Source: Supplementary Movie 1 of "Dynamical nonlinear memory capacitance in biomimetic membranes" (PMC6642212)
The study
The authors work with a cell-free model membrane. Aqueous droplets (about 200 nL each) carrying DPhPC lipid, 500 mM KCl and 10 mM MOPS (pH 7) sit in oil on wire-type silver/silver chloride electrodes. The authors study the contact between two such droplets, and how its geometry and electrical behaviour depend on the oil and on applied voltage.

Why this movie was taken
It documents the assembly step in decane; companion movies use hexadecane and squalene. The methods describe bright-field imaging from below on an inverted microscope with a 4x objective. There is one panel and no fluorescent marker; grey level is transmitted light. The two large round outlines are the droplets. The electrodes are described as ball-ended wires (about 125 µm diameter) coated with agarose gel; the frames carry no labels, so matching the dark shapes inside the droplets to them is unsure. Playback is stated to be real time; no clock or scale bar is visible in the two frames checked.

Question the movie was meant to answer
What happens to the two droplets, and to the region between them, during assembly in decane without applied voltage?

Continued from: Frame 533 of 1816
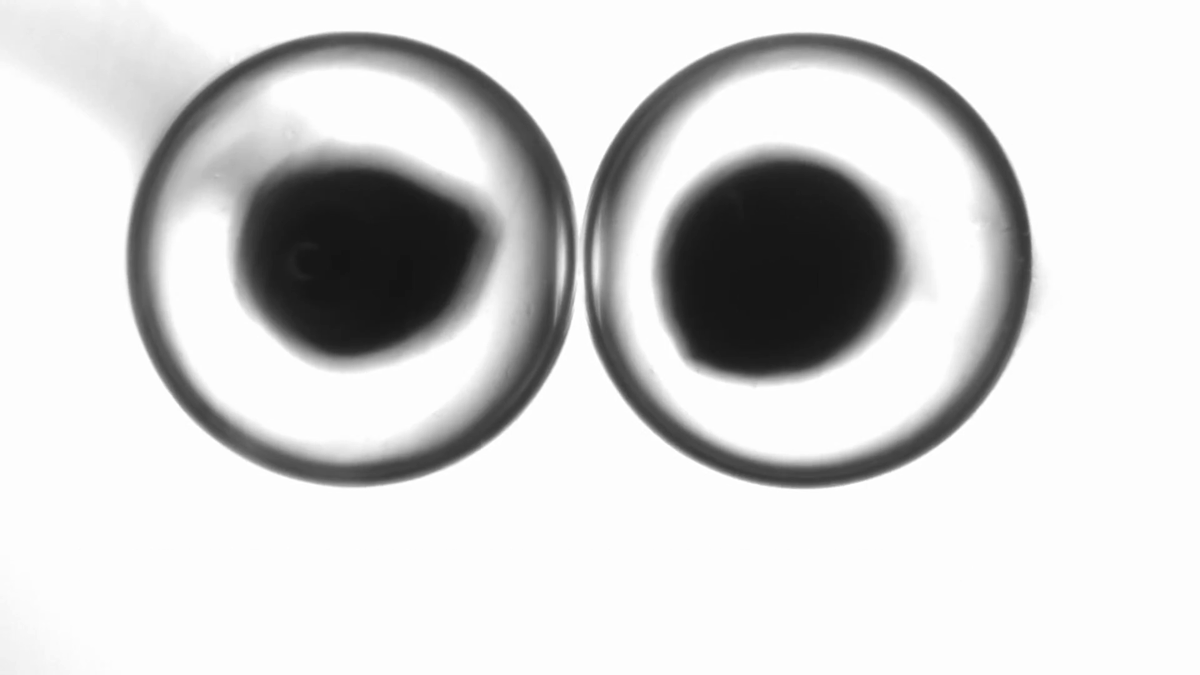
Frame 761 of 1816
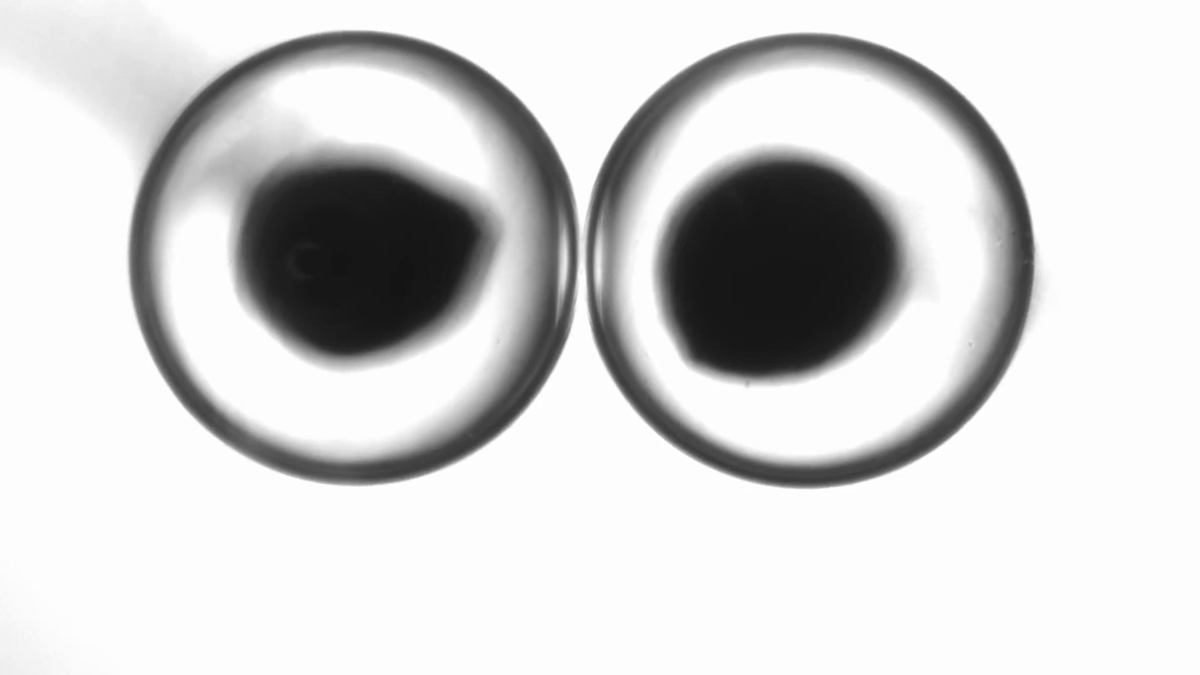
The assembly remains stalled: both compartments stay intact, their spacing keeps its earlier value, and the contact keeps the same grey level, so no adhesive patch is recognisable. The two outlines continue to sway together along the line joining them, by a few micrometres about every 35 frames, while their electrodes hardly move; averaged over a cycle, they do not creep. The water can therefore slide a little on its electrode in both droplets, and it is probably carried by slow oil movement. The tapered electrode and its droplet also wander several micrometres across that line and partly return, without breaking or joining the pair.

Adhesion would instead bring the droplets closer and widen the contact. A film that is sheared gently by this wandering yet keeps the droplets separate and unfused fits two lubricated, lipid-covered interfaces with oil still between them. Neither droplet changes diameter, so there is still no sign of swelling or water loss, and any further lipid packing is unseen.

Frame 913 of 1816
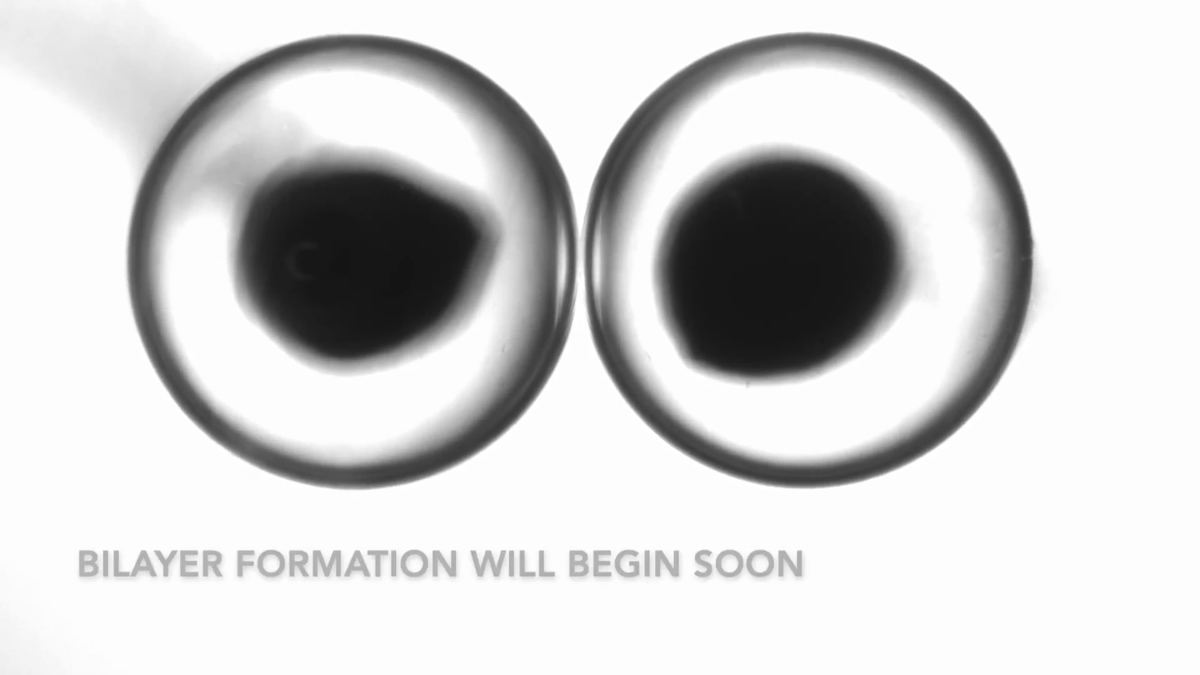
The pair is still at the pre-bilayer stage: a decane film probably separates two intact compartments that remain lightly pressed together, and the contact has neither widened nor darkened. Apart from the shared rhythmic sway, the main movement is a shift of about 6 µm across the line joining the droplets, in the droplet whose dark body tapers toward its neighbour. It comes mostly past the middle of the interval, with the dark body moving along, so the electrode probably settled or was nudged slightly. The neighbour hardly follows, which suggests that the film still lets the monolayers slide past each other; so small a step is weak evidence.

The authors' caption now says that bilayer formation will begin soon. This agrees that none has formed, but is their foresight, not a visible change. With the droplets already touching, what delays adhesion is probably the slow drainage of the last oil down to nanometre tail contact, and not the distance between the droplets.

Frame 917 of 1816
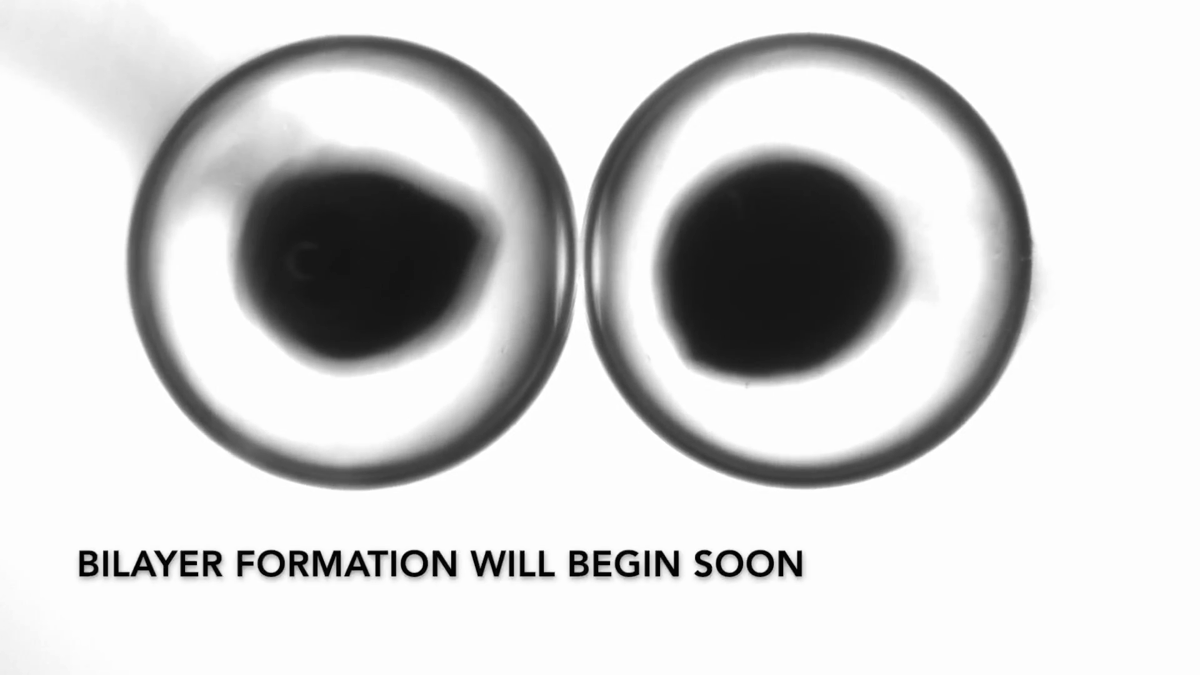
The system does not visibly change over these four frames. Both droplets stay intact and lightly pressed together, presumably with a decane film still between their DPhPC monolayers, and there is no wide contact or sharp corner of the kind that strong adhesion would produce. Outlines and dark bodies hold their places to within about a pixel, so the slight sideways shift before this interval has neither clearly continued nor reversed. That fits a brief settling of one electrode better than a steady pull between the droplets.

Only the authors' caption becomes fully visible, and it still describes a future event. The interval is too short to test whether oil is draining: thinning by tens or hundreds of nanometres would be far below what this bright-field view resolves, so the film could be approaching the range of van der Waals attraction without any sign here.

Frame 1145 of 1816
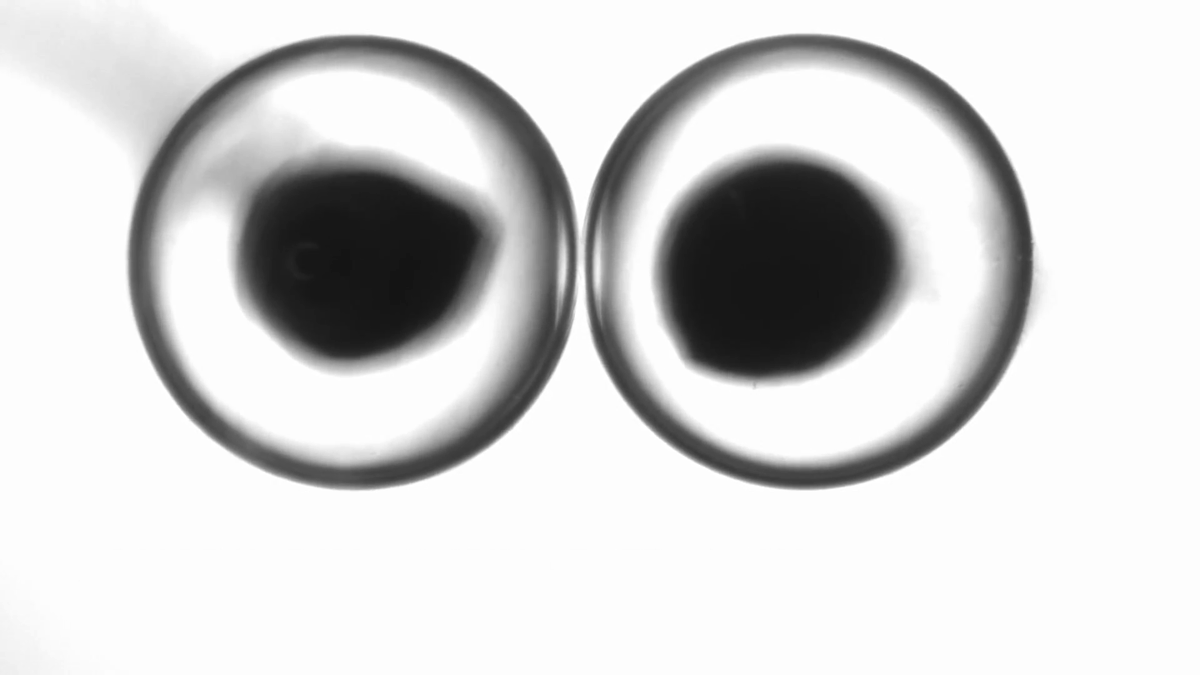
The system is still waiting for assembly: both compartments stay intact, the contact keeps its grey level, and the fitted outlines overlap by nearly the same few micrometres as before, with at most half a micrometre of further approach. The authors' caption disappears partway through without any change in the droplets, so the bilayer it announces has not visibly begun.

The length of this stall is informative. The droplets touch, so an oil layer many micrometres thick cannot be what holds the monolayers apart. Assuming a tension near 1 mN/m, the pressure inside each droplet should squeeze the film with only a few pascals. A decane film roughly 100 nm thick across a contact under 100 µm wide would then thin by only nanometres per second, and ever more slowly as it thins. A long, featureless wait is therefore what slow drainage predicts, although a rare first meeting of lipid tails could also set the delay. Unchanged diameters still give no sign of water loss or exchange.

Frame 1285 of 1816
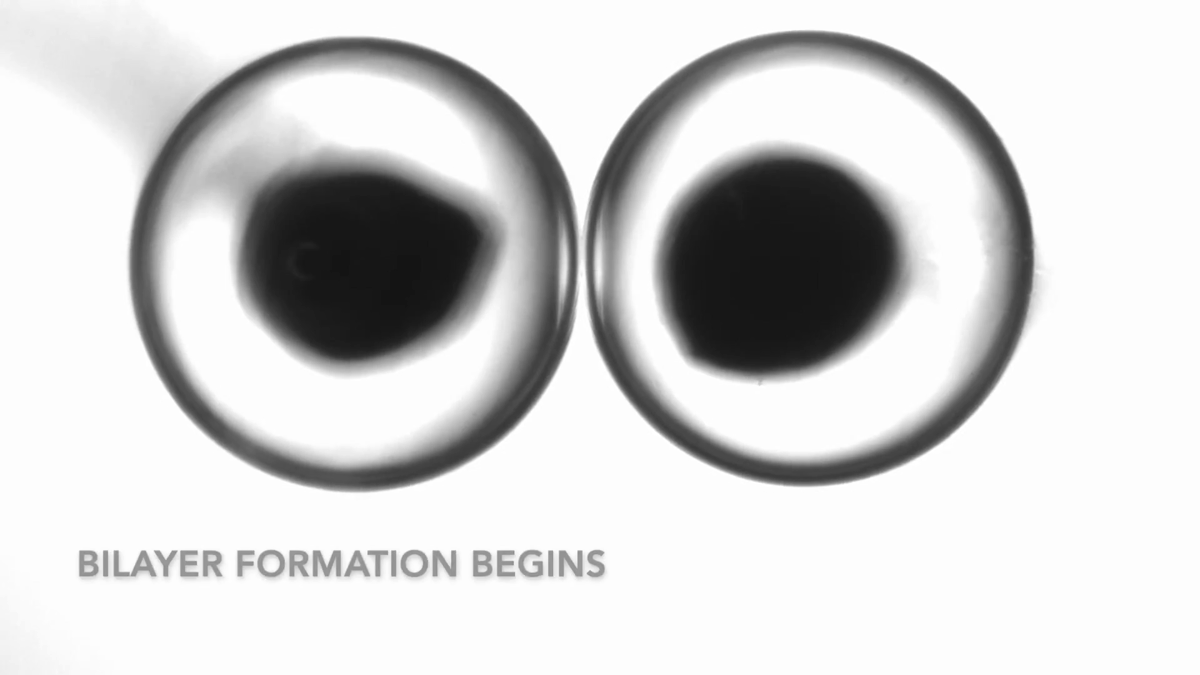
The pair is pressed together slightly more firmly late in the interval, but has not visibly adhered. The tapered electrode creeps about 3 µm toward the other droplet, and the overlap of the fitted outlines grows by a little over half a micrometre, about as much as earlier electrode wandering would predict. Across the line joining them, the two droplets move a few micrometres in opposite directions, each with its electrode, so the electrodes, not a force from the contact, probably set this movement; a lubricating decane film would let the interfaces slip past each other.

The authors' caption now places the start of bilayer formation here, yet the contact has neither widened nor changed its grey level. A first patch where lipid tails meet could be only micrometres wide and hidden by rim refraction. The slight extra squeeze may help expel the last oil, but the droplets were pressed almost as hard soon after they first met without joining, so the long drainage probably matters too. Growth of a patch should next widen the contact and draw the droplets closer.

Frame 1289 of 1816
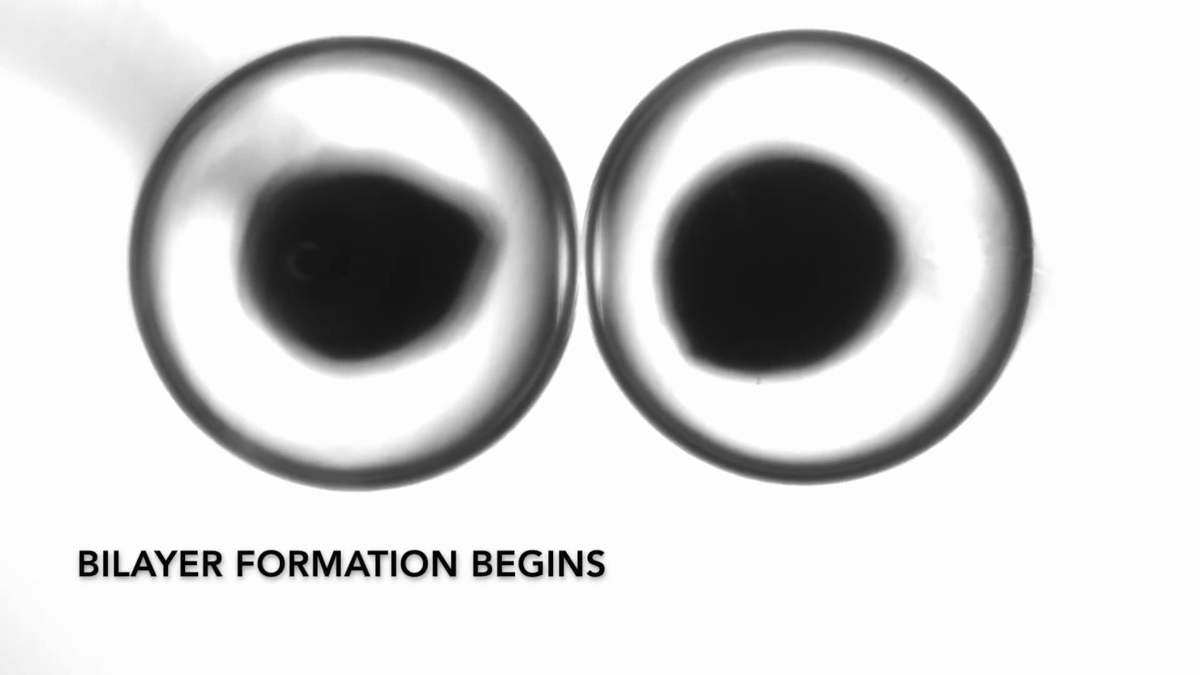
The droplets do not visibly change over these four frames: both compartments stay intact, the contact keeps its width and grey level, and neither droplet is drawn measurably closer to its neighbour. Outlines and electrodes hold to within about a pixel.

Only the authors' caption strengthens, and the start of bilayer formation that it announces still rests on their judgement. If a first patch of DPhPC tails has met, it has not yet grown enough to show. In similar systems, such a patch spreads as its edge zips the monolayers together and expels decane, and adhesion then widens the contact until the tensions balance. Decane is known to stay among lipid tails and thicken the bilayer [PMC12670394], which should keep adhesion weak and the reshaping modest. So short an interval cannot separate a newly formed patch from a film that is still draining.

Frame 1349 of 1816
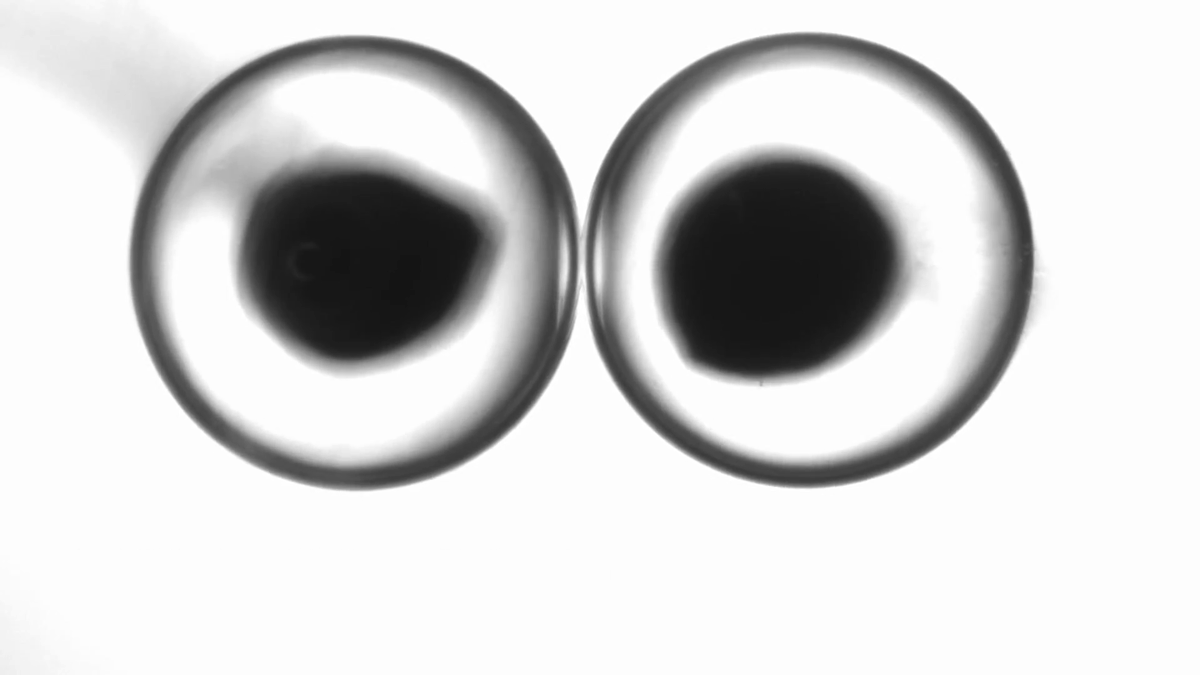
Assembly becomes visible: the contact between the droplets changes state and starts to spread. From about frame 300 of the second thousand frames onward, roughly fifteen frames after the authors' caption appeared, the pale strip between the facing rims dims, and the two small dark marks that bound its middle move apart, from roughly 60 to about 75–80 µm on the same size assumption. Both ends advance outward together with the dimming, while the oil farther out stays bright.

This is what a spreading bilayer should look like: where DPhPC tails meet, the two monolayers zip together, and the edge of the patch pushes decane outward into the wedge of oil on either side. The light does not show molecular thickness, so the identification rests on the timing with the caption and on the way the zone spreads without the electrodes closing in further.

The droplets themselves are drawn together by less than a micrometre, and the droplet with the rounder dark body shifts about 5 µm sideways with its electrode, which is a separate movement. Both outlines stay intact, so the compartments are joining without fusing.

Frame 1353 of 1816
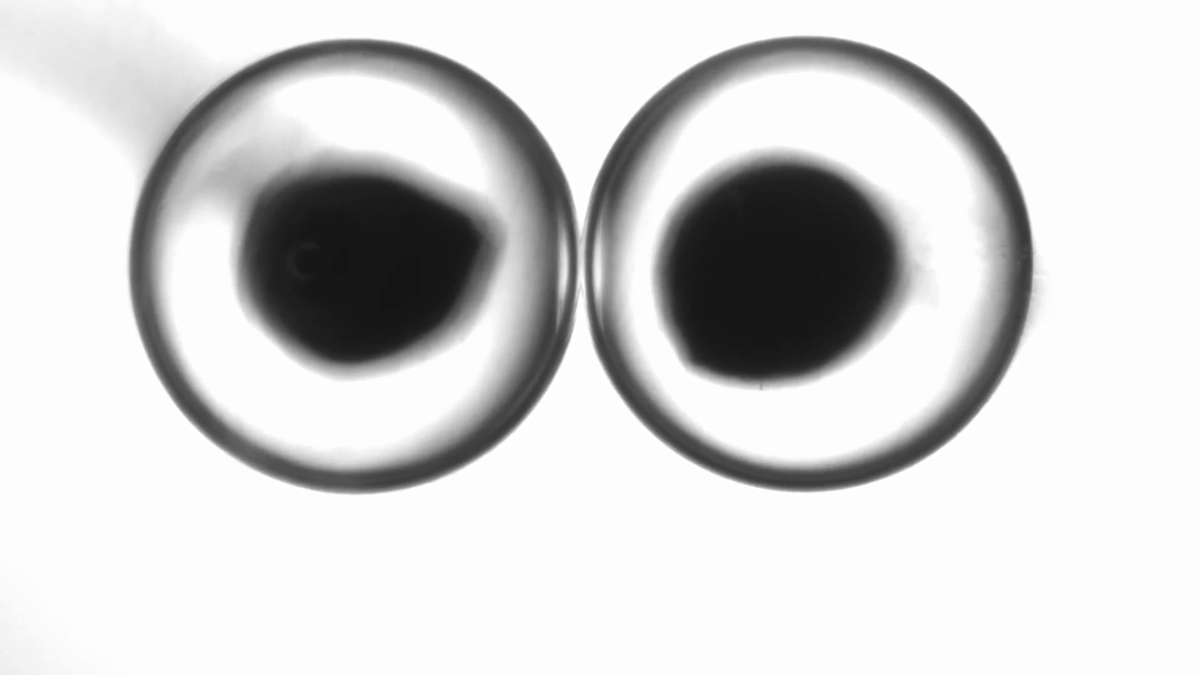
The young contact survives a small jolt. Both droplets and their dark bodies shift together by roughly 6 µm across the line joining them, on the same size assumption. Water and electrode move as one in both compartments, so this is probably a small knock of the stage or the whole holder; a force from the growing contact would instead pull the droplets toward each other.

The pair keeps its spacing to within about a pixel, the marks bounding the darkened contact zone stay in place between the droplets, and both outlines remain intact, so the compartments neither separate nor fuse. A shared movement barely shears the contact, so this does not test the strength of the bilayer that is probably spreading there. Its edges can be expected to advance by only a micrometre or two in so few frames, which is too little to measure reliably.

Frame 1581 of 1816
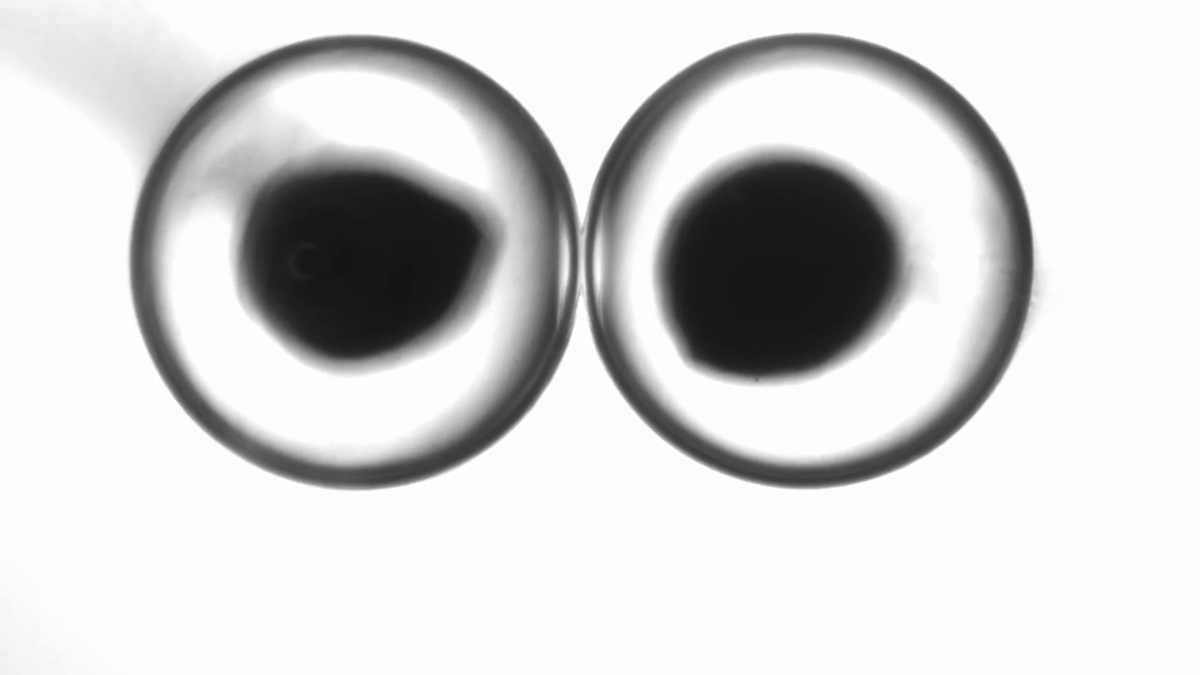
The contact spreads to a stable size. The two marks bounding the darkened zone move apart from about 80 µm to nearly 100 µm on the same size assumption, quickly over the first fifty frames and then ever more slowly, until growth all but stops around a hundred frames into the interval. The zone dims at the same pace.

This slowing is expected of a zipping bilayer: its edge advances until the pull of the adhering tails is balanced by the two monolayer tensions. A contact this narrow between droplets of this size corresponds to an angle of only about 8° on each side, so adhesion must be weak, as expected if decane remains among the tails.

The droplets also draw together by up to about a micrometre. The tapered electrode leans in and out over the same time, but by the end the droplets are closer than that electrode position would have given before, which suggests that the contact now pulls on the water. The earlier sideways jolt is undone early on, favouring a knock of the holder.

A small speck beside the rounder dark body creeps about 8 µm relative to it; it may ride on a fluid interface or be loose debris.

